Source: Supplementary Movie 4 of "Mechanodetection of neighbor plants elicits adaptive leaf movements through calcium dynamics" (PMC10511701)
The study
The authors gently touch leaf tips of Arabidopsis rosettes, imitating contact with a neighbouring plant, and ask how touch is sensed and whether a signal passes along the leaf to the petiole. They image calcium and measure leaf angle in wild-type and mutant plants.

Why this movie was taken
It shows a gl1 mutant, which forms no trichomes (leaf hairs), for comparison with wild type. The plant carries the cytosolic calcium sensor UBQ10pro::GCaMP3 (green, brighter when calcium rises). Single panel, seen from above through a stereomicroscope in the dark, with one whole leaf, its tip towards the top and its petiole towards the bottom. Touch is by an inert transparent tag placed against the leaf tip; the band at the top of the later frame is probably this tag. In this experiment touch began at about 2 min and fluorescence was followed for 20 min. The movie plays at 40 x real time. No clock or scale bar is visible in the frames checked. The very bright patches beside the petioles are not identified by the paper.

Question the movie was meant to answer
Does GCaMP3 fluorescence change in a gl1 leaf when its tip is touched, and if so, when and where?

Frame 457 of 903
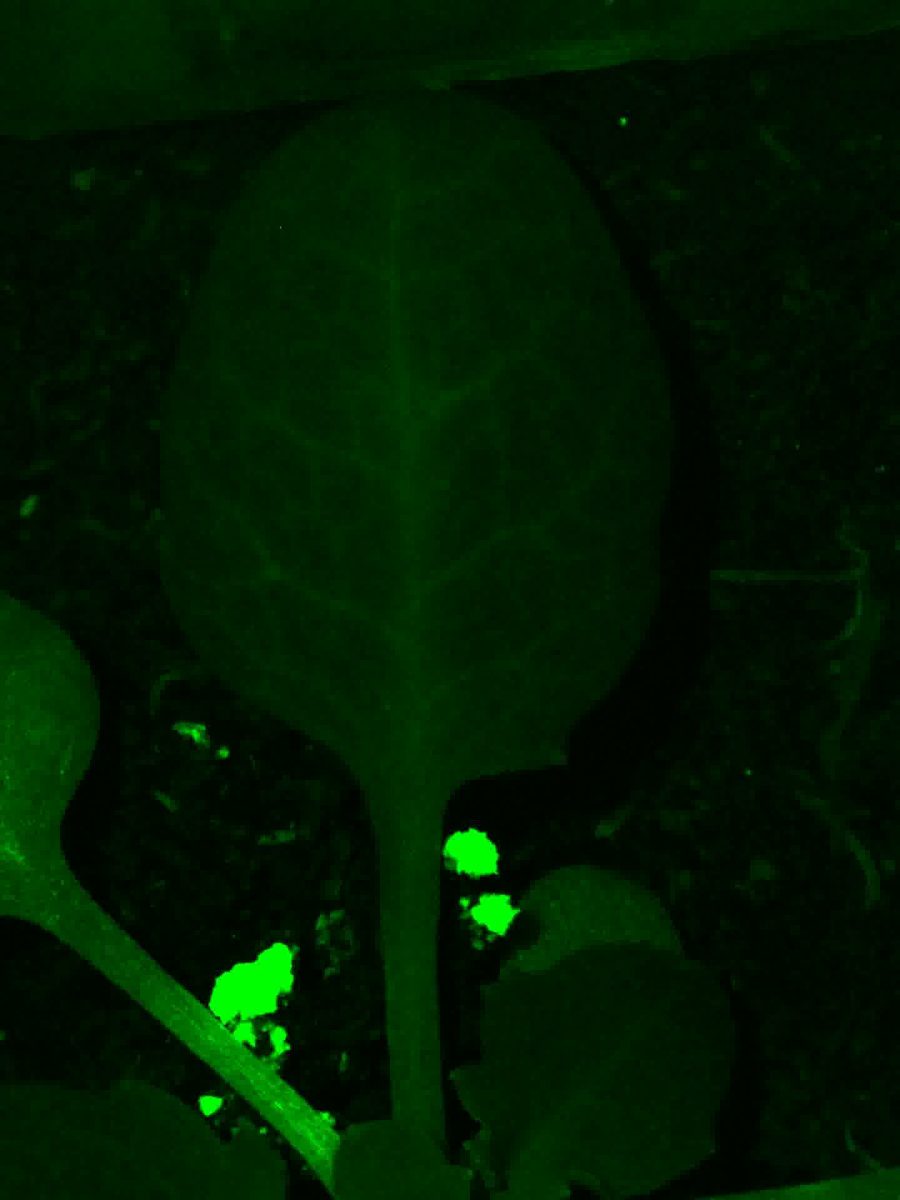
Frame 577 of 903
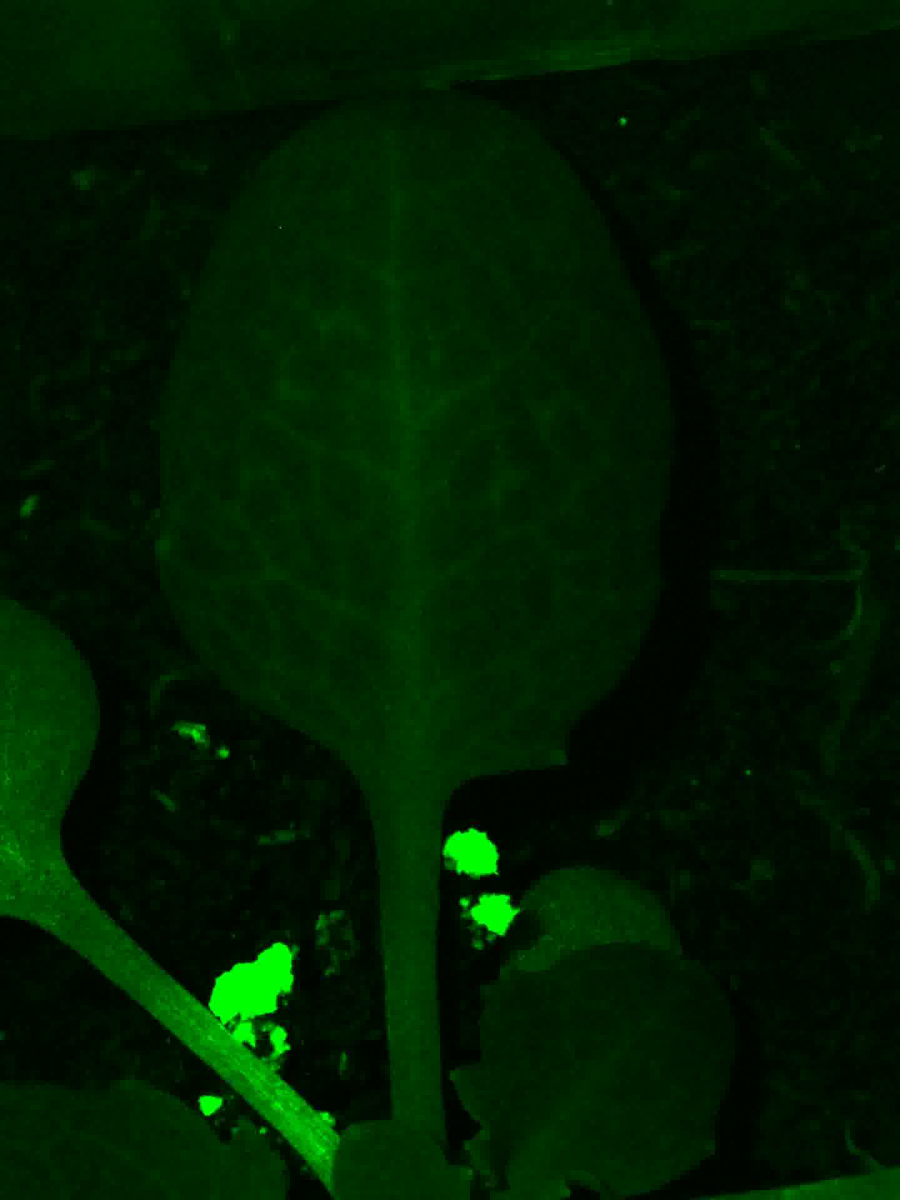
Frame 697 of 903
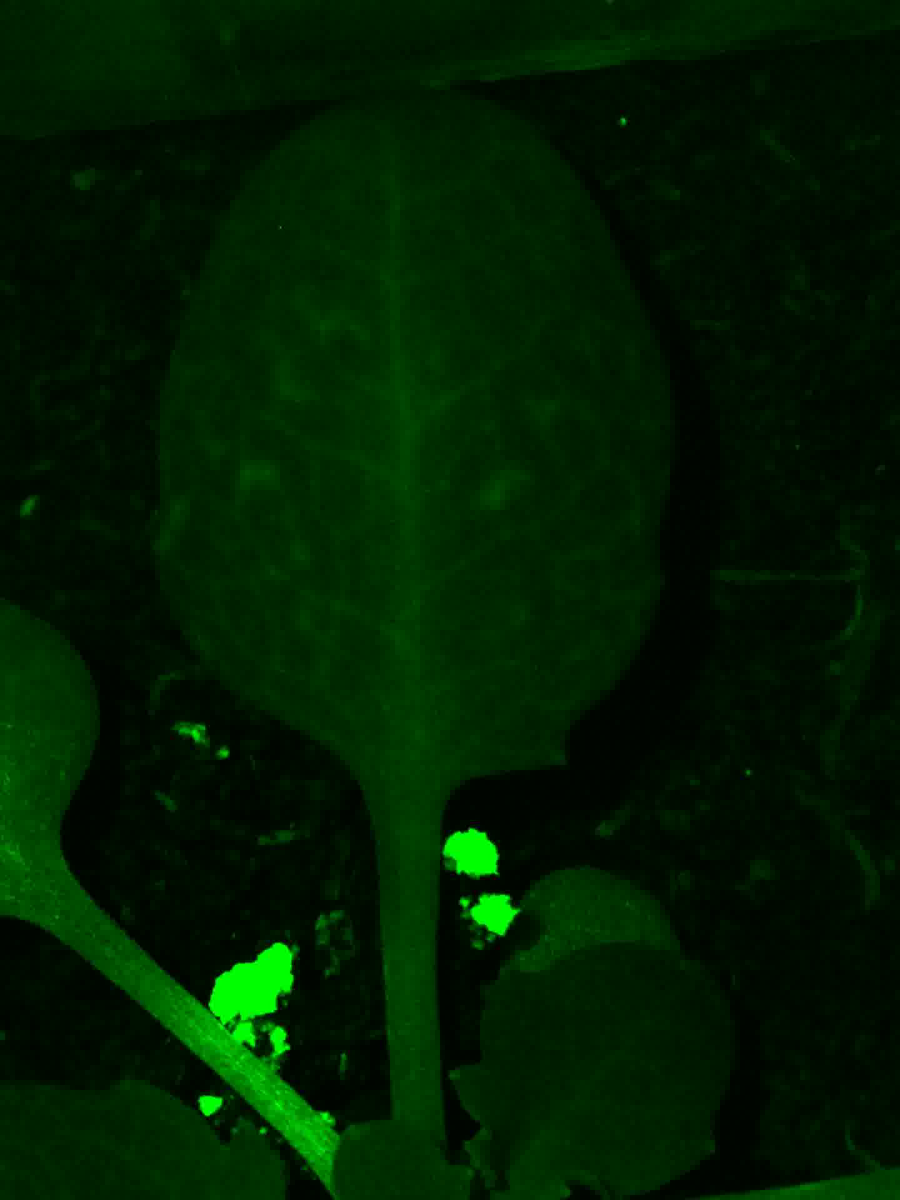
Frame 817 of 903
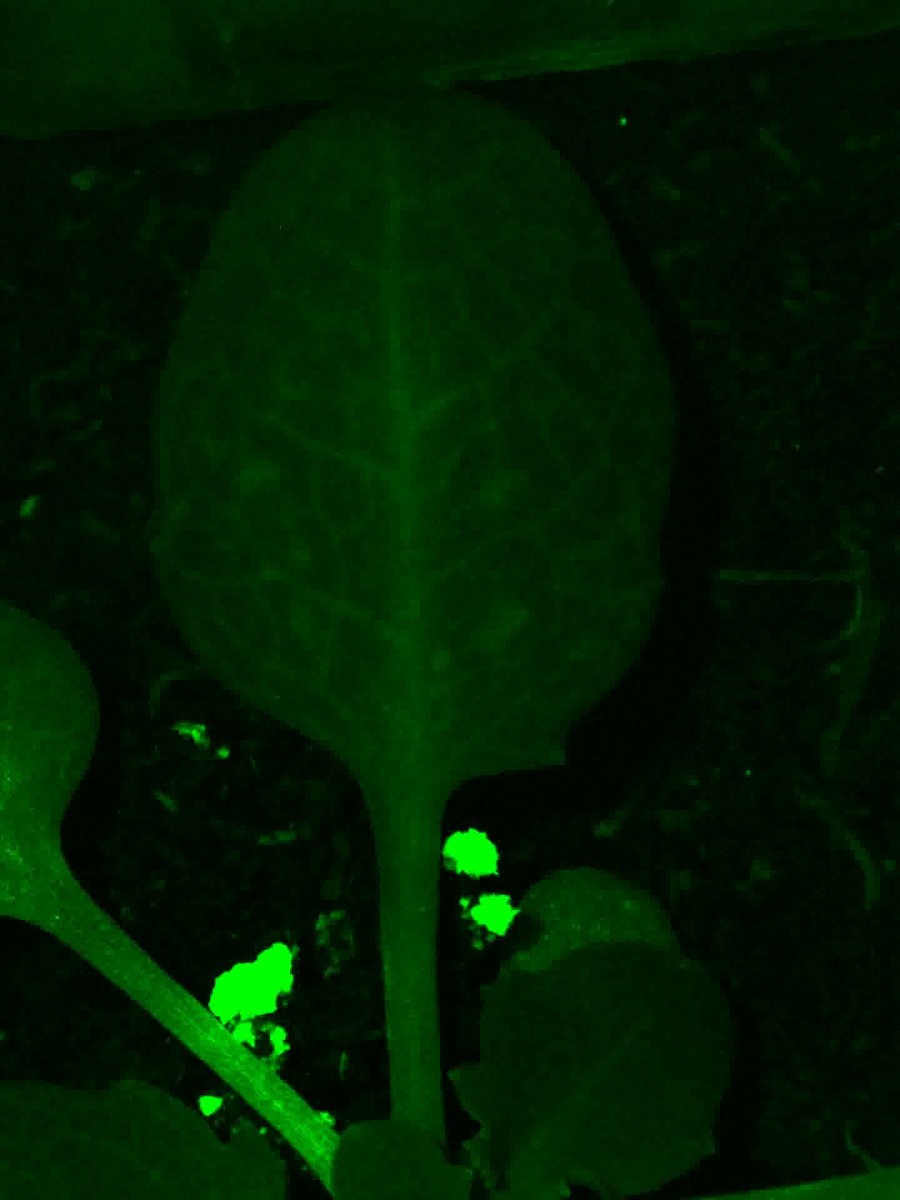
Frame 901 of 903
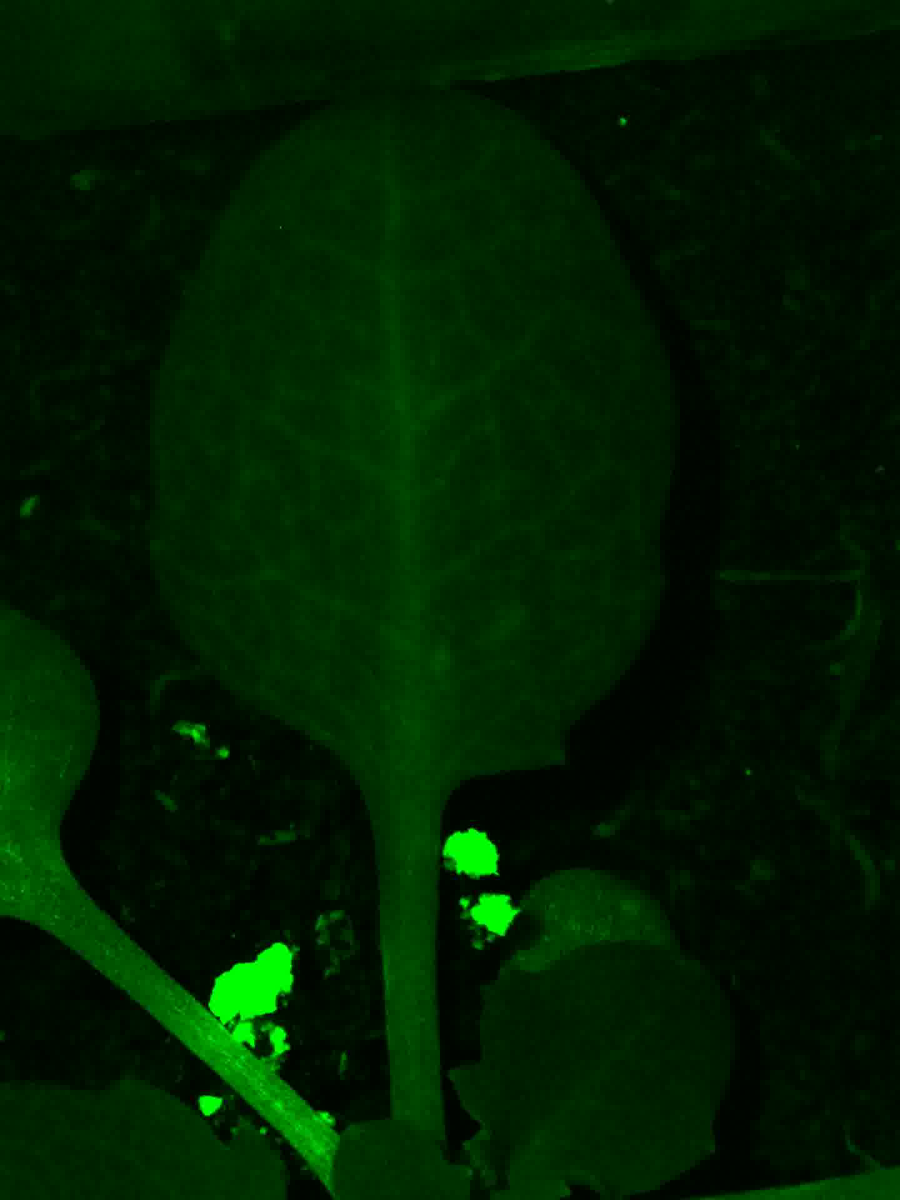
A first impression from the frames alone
Discrete islands of GCaMP3 light up in turn from tip to base without a joining front. Frames: patches emerge from about frame 541-577, become distinct islands by 618-721 and fade in place. Those nearer the tip peak first, and lower ones are still visible near 798-849. Each lasts roughly three to four minutes if the movie spans 20 min, and the tissue between is barely recruited. Knowledge: touch and wound calcium signals in leaves usually spread as continuous waves or along veins. Inference: an ordered series of non-propagating local transients, far from the contact and ten or more minutes late, fits neither form. A slow mobile cue, a tip-to-base gradient in excitability or cell age, or vein-bounded patches behaving as units (as in patchy stomatal behaviour) could set the order. The plant is hairless, so trichome-base cells cannot be the source.

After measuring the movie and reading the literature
Calcium-sensor patches between veins of a touched leaf
Ten or more minutes after its tip was touched, one hairless leaf showed about twenty small patches of calcium-sensor glow beside minor veins that brightened slowly in place; fewer and weaker patches also appeared in leaves nobody touched, so whether touch caused them cannot be told.

In one touched hairless leaf, about twenty small patches beside minor veins brighten in mid-blade and then also in the basal half. They stay where they begin, and drift, soil background and encoding do not explain them. They begin 10-15 min after contact. Thirteen of 23 are shown to rise and fall by half; ten are still bright at the end. Those that finish last about six minutes, not three to four. Tissue between them also brightens, by about a quarter.

The tip-to-base order is the weak part. My first set of 23 gave a correlation of 0.57 with a permutation p of 0.005. Repeated over 24 detector settings, all detected sites gave a significant order in only three, all for the brightest interior islands (9-13 of them); once dimmer or marginal sites are counted it disappears. The earliest island lies on the basal-half margin. So the order is a feature of the brightest few in one leaf.

Whether touch causes the patches is untested: no untouched gl1 movie exists. Against touch, a neighbour leaf nobody touched in the glr movie develops vein-side patches at the same clock time, the untouched left leaf of the gl1 plant has its own transient, and the signal is already changing before contact. Nothing rises at the tip first: bands start together and the apical one rises least. For touch, the untouched leaves have only 3, 1 and 0 strong sites against 23, and the gl1 control still shows none. The touched glr leaf has almost none, and touched wild type shows a joined front instead, so islands repeat in 0 of 2 other touched leaves.

The paper prints the patches in Fig. 6a without comment; its plotted positions are the tip, main vein and petiole, control-subtracted, and cannot show them. Its untouched controls rise during recording. The nearest work I opened reports cytosolic calcium rises about 10 and 30 min after lights go off, and a leaf-imaging protocol discards untreated leaves with large transients. What is left as new is the shape: fixed islands beside veins.

I favour patchy activity set off by the recording or arising spontaneously (inference, about 45%), with a late touch cue at about 30%. That the signal is calcium, and its cell layer, are assumed. The useful caution is that midrib and tip regions in this assay miss strong local changes in the blade.

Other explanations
(a) Late touch-started cue reaching susceptible patches: ~30%. For: far more and stronger patches in the touched gl1 leaf than in untouched neighbours; no patches in the control still; base-ward timing in the brightest interior islands (n=9, rho >0.9). Against: order lost when dimmer or marginal sites are counted; no rise at the tip first, apical band rises least and all bands begin together; touched glr leaf lacks them. 
(b) Leaf age or water status setting which patches respond and when, without a travelling cue: ~15%. For: fixed sites, basal bands stronger. Against: not tested independently; no order in the glr neighbour (rho -0.07, n=15). 
(c) Imaging artefact: <4%. Drift and soil exclude it. 
(d) pH or autofluorescence change instead of Ca2+: ~6%, untested. 
(e) Trichome bases: excluded by genotype; none seen.

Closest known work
PMC7028143 (opened in part), nearest: dark-induced cytosolic Ca2+ rises in Arabidopsis, ~10 min spike and ~30 min rise. Same: timing class. Differs: aequorin, no vein-side islands in the passages read. Left as new: the spatial form. 
PMC5614317 (opened in part): GCaMP3 leaf protocol discards pairs whose untreated control has transients >0.2, so unprompted transients are known; no islands mapped. 
PMC8904797 (opened in part): trichome-centred waves, compromised in gl1; different source and shape. 
PMC10582025 (opened in part): volatile-induced Ca2+ in guard, mesophyll and vein cells; different stimulus. 
PMC9586480 (abstract only): amino-acid diffusion/flow behind Ca2+ waves, a possible cue. 
PMC3779832, PMC7332885 (abstracts only): stomatal patchiness or vein-related gas exchange, no Ca2+.

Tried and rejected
Low-threshold detector including vein fading: 78 peaks, rho 0.33, rejected. Raw-area segmentation merged veins and edge. Local-contrast percentile is not specific in wild type, where veins and tip front raise it (0.29), so that movie was judged on maps. Strict tip-to-base sequence: dropped after 24 detector settings. My earlier claim that untouched patches are comparable in strength: withdrawn. Nine literature searches found no such islands; absence is not proof.

